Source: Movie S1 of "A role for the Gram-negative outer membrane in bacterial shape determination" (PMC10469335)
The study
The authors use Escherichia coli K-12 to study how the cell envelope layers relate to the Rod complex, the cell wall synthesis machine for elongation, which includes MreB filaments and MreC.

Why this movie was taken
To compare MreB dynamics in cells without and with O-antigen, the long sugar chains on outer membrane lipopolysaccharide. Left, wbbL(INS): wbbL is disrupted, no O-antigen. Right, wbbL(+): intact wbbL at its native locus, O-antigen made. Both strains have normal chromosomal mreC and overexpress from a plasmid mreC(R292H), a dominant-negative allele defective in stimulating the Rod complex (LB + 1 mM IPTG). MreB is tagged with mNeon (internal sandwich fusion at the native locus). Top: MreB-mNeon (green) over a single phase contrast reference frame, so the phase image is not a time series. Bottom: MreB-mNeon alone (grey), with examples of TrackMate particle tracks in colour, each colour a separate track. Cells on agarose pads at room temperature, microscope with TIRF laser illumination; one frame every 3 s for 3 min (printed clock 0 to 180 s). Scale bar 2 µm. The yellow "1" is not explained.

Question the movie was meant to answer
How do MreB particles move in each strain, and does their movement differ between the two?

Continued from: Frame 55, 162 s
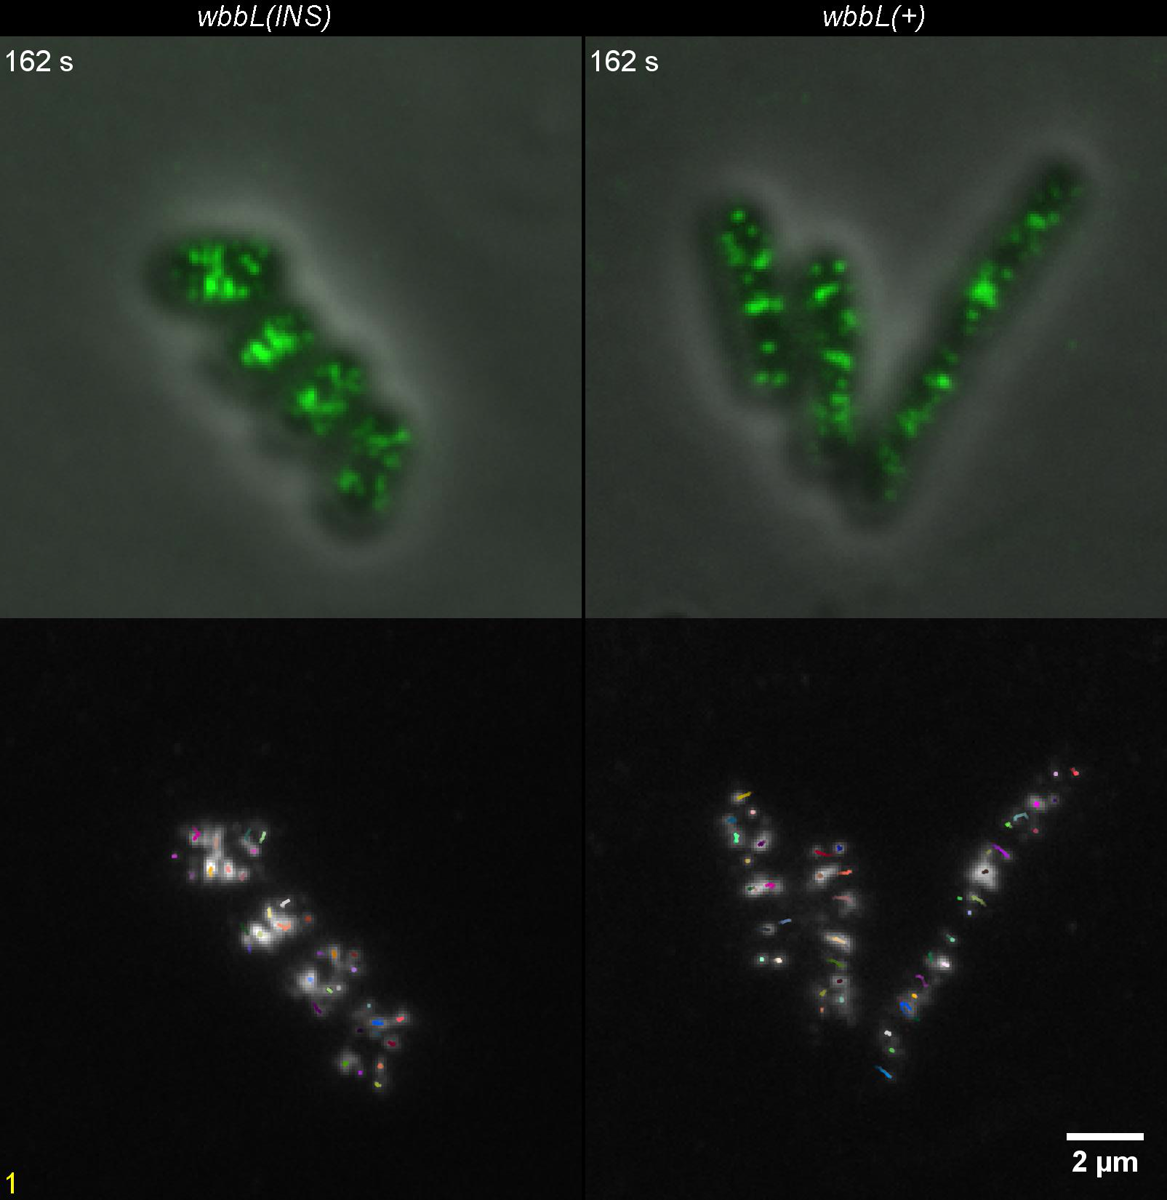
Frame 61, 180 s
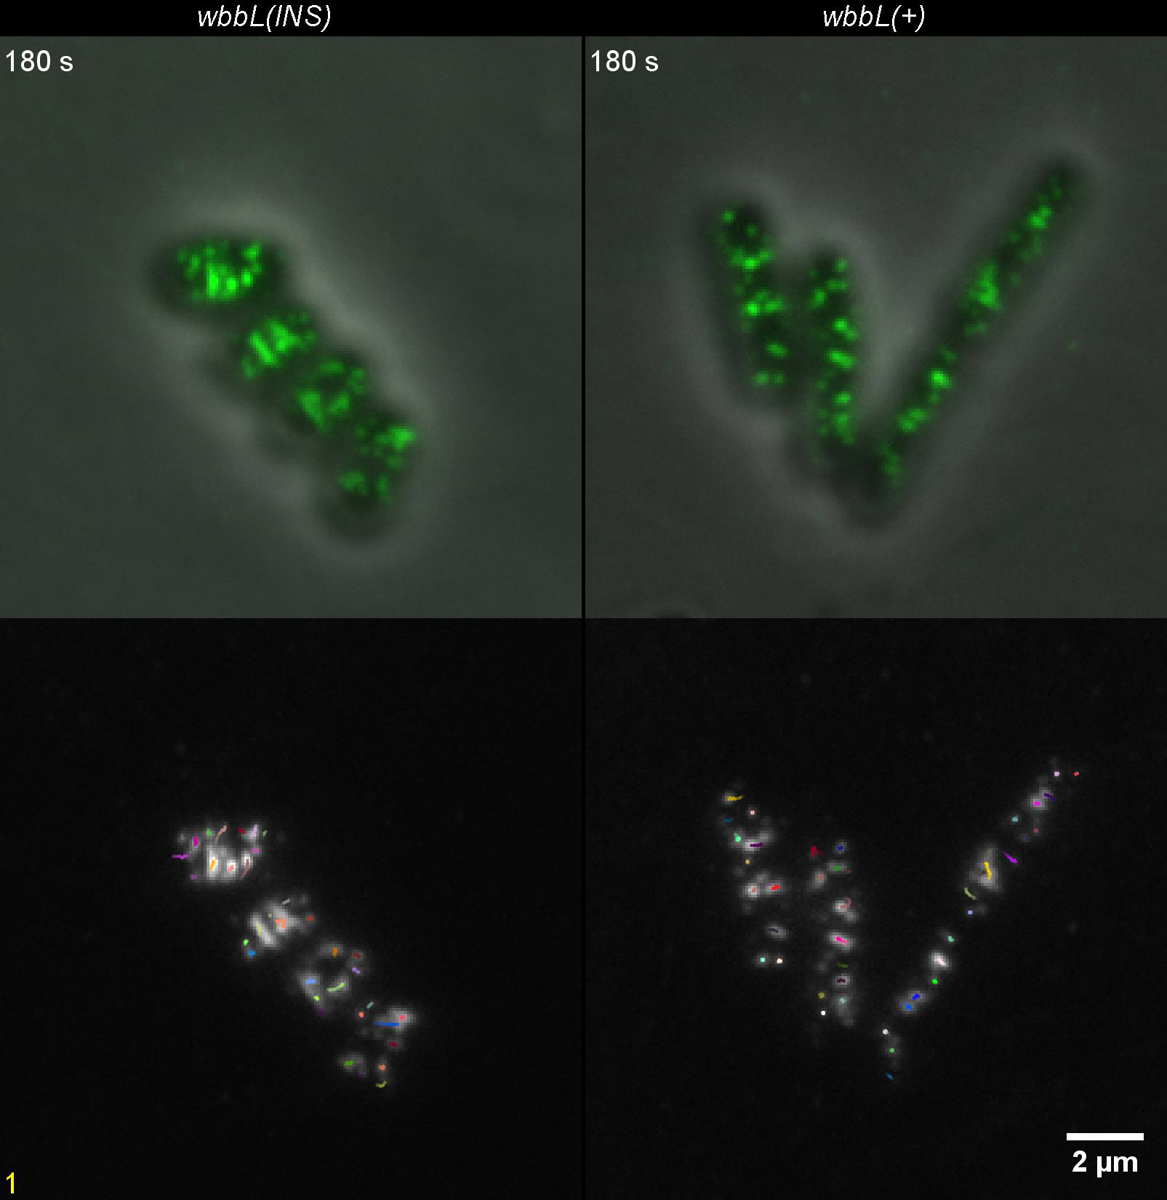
Individual Rod complexes in the wbbL(+) rods complete crossings of the visible surface, as expected if wall insertion carries MreB around the circumference. The particle that entered at the middle rod's upper pole has reached the opposite edge, about 0.8 µm away, at some 15 nm per second, and its track shrinks to a knot. The long-rod particle followed since 144 s has left only a short edge remnant, probably having rounded out of the TIRF layer. The left rod's bar separates into two spots, and the longest rod's mid-cell patch spreads, with one oblique track inside it.

In wbbL(INS), the cell adjoining the end cell sharpens its MreB into slender crosswise bars that stay in place. The constricting cell yields a crosswise track of about 0.6 µm beside a brightening patch. The end cell shows one short track along its long axis and another of 0.4-0.5 µm across it, so movement persists to the end.

Over three minutes, both strains assemble and remodel filaments, and in both the moving MreB goes mainly around the circumference at about 10-20 nm per second. The wbbL(+) rods show more long runs, about three times as many of 0.4 µm or more, but the wbbL(INS) end cell is as active for its size as they are, and only the other three fall short. That suggests O-antigen raises the number of active Rod complexes despite MreC(R292H) rather than their speed, but the difference is one of degree, in few cells, and cell width could contribute.

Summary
The Rod complex builds E. coli's side wall, and from other work its wall insertion drives MreB filaments around the circumference. Both strains still assemble membrane-associated MreB under MreC(R292H). At 0 s the wbbL(+) cells are narrow rods, while the wbbL(INS) cells are short, wide and clustered. Part of the apparent wbbL(+) movement at 12 s is a slip of the whole field by about 0.1 µm; later movement is not. In both strains moving MreB goes mainly across the short axis, at about 10-20 nm per second, against 22 ± 6 nm per second reported for wild-type cells [PMC6207328]. In wbbL(+), one particle in the longest rod covers about 0.75 µm (114-162 s) and another crosses the middle rod (114-171 s). Clusters form and loosen: the middle rod's bright focus (99 s) disperses from 129 s. In the wbbL(INS) end cell, a particle crosses about 1 µm from 12 to 90 s and others follow along the same bars. The other three wbbL(INS) cells mostly hold local MreB, with occasional crosswise runs such as those in the constricting cell at 144 and 180 s.

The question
Partly answered. MreB moves directionally in both strains, but more of it does so in wbbL(+). Particles move crosswise faster than 8 nm per second about 41% of the time in wbbL(+) (39-43% in each rod) and 30% in wbbL(INS), against 6-9% along the long axis in both. Crosswise runs of at least 0.4 µm number about 36 in three rods and 12 in four wbbL(INS) cells, at similar speeds. Seven of the 12 are in the end cell, which matches the rods for its number of particles; the other three cells have about a third as many. The strains differ most in the first minute. This fits O-antigen keeping more Rod complexes active despite MreC(R292H), without making them faster. However, only a few cells are shown, bar remodelling can mimic transport, cell width also differs, and MreB motion reports wall synthesis only indirectly. The movie cannot show how O-antigen acts.

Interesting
1. MreB in the wbbL(INS) end cell forms crosswise bars at 66 s, loses them, and regains them in nearly the same place at 99 s, while particles move along them one after another. Bars may therefore be rows of travelling filaments on one path. In round B. subtilis cells MreB still moves directionally but in all directions [PMC5854468]; here the crosswise bias survives, perhaps because these cells still have a long axis. Confidence is moderate for the movement, low for the cause. The PBP2 inhibitor mecillinam should stop the particles if synthesis drives them, and photobleaching a bar would separate sliding from subunit exchange.

2. MreB clusters in wbbL(+) are reversible. The middle rod's focus persists for tens of seconds, then splits into spots. It could be a temporary store of filaments or chance overlap. Confidence is high for the dispersal, low for a function. Single-molecule imaging of MreB with PBP2 would test whether clusters release active complexes.

3. wbbL(INS) cells differ from one another as much as the strains do: the end cell has many long runs, one of its neighbours almost none. The MreC(R292H) to MreC ratio may vary between cells. Confidence is moderate for the contrast, low for the cause with four cells. Tagging both MreC forms and relating their ratio to MreB movement and cell width would test it.

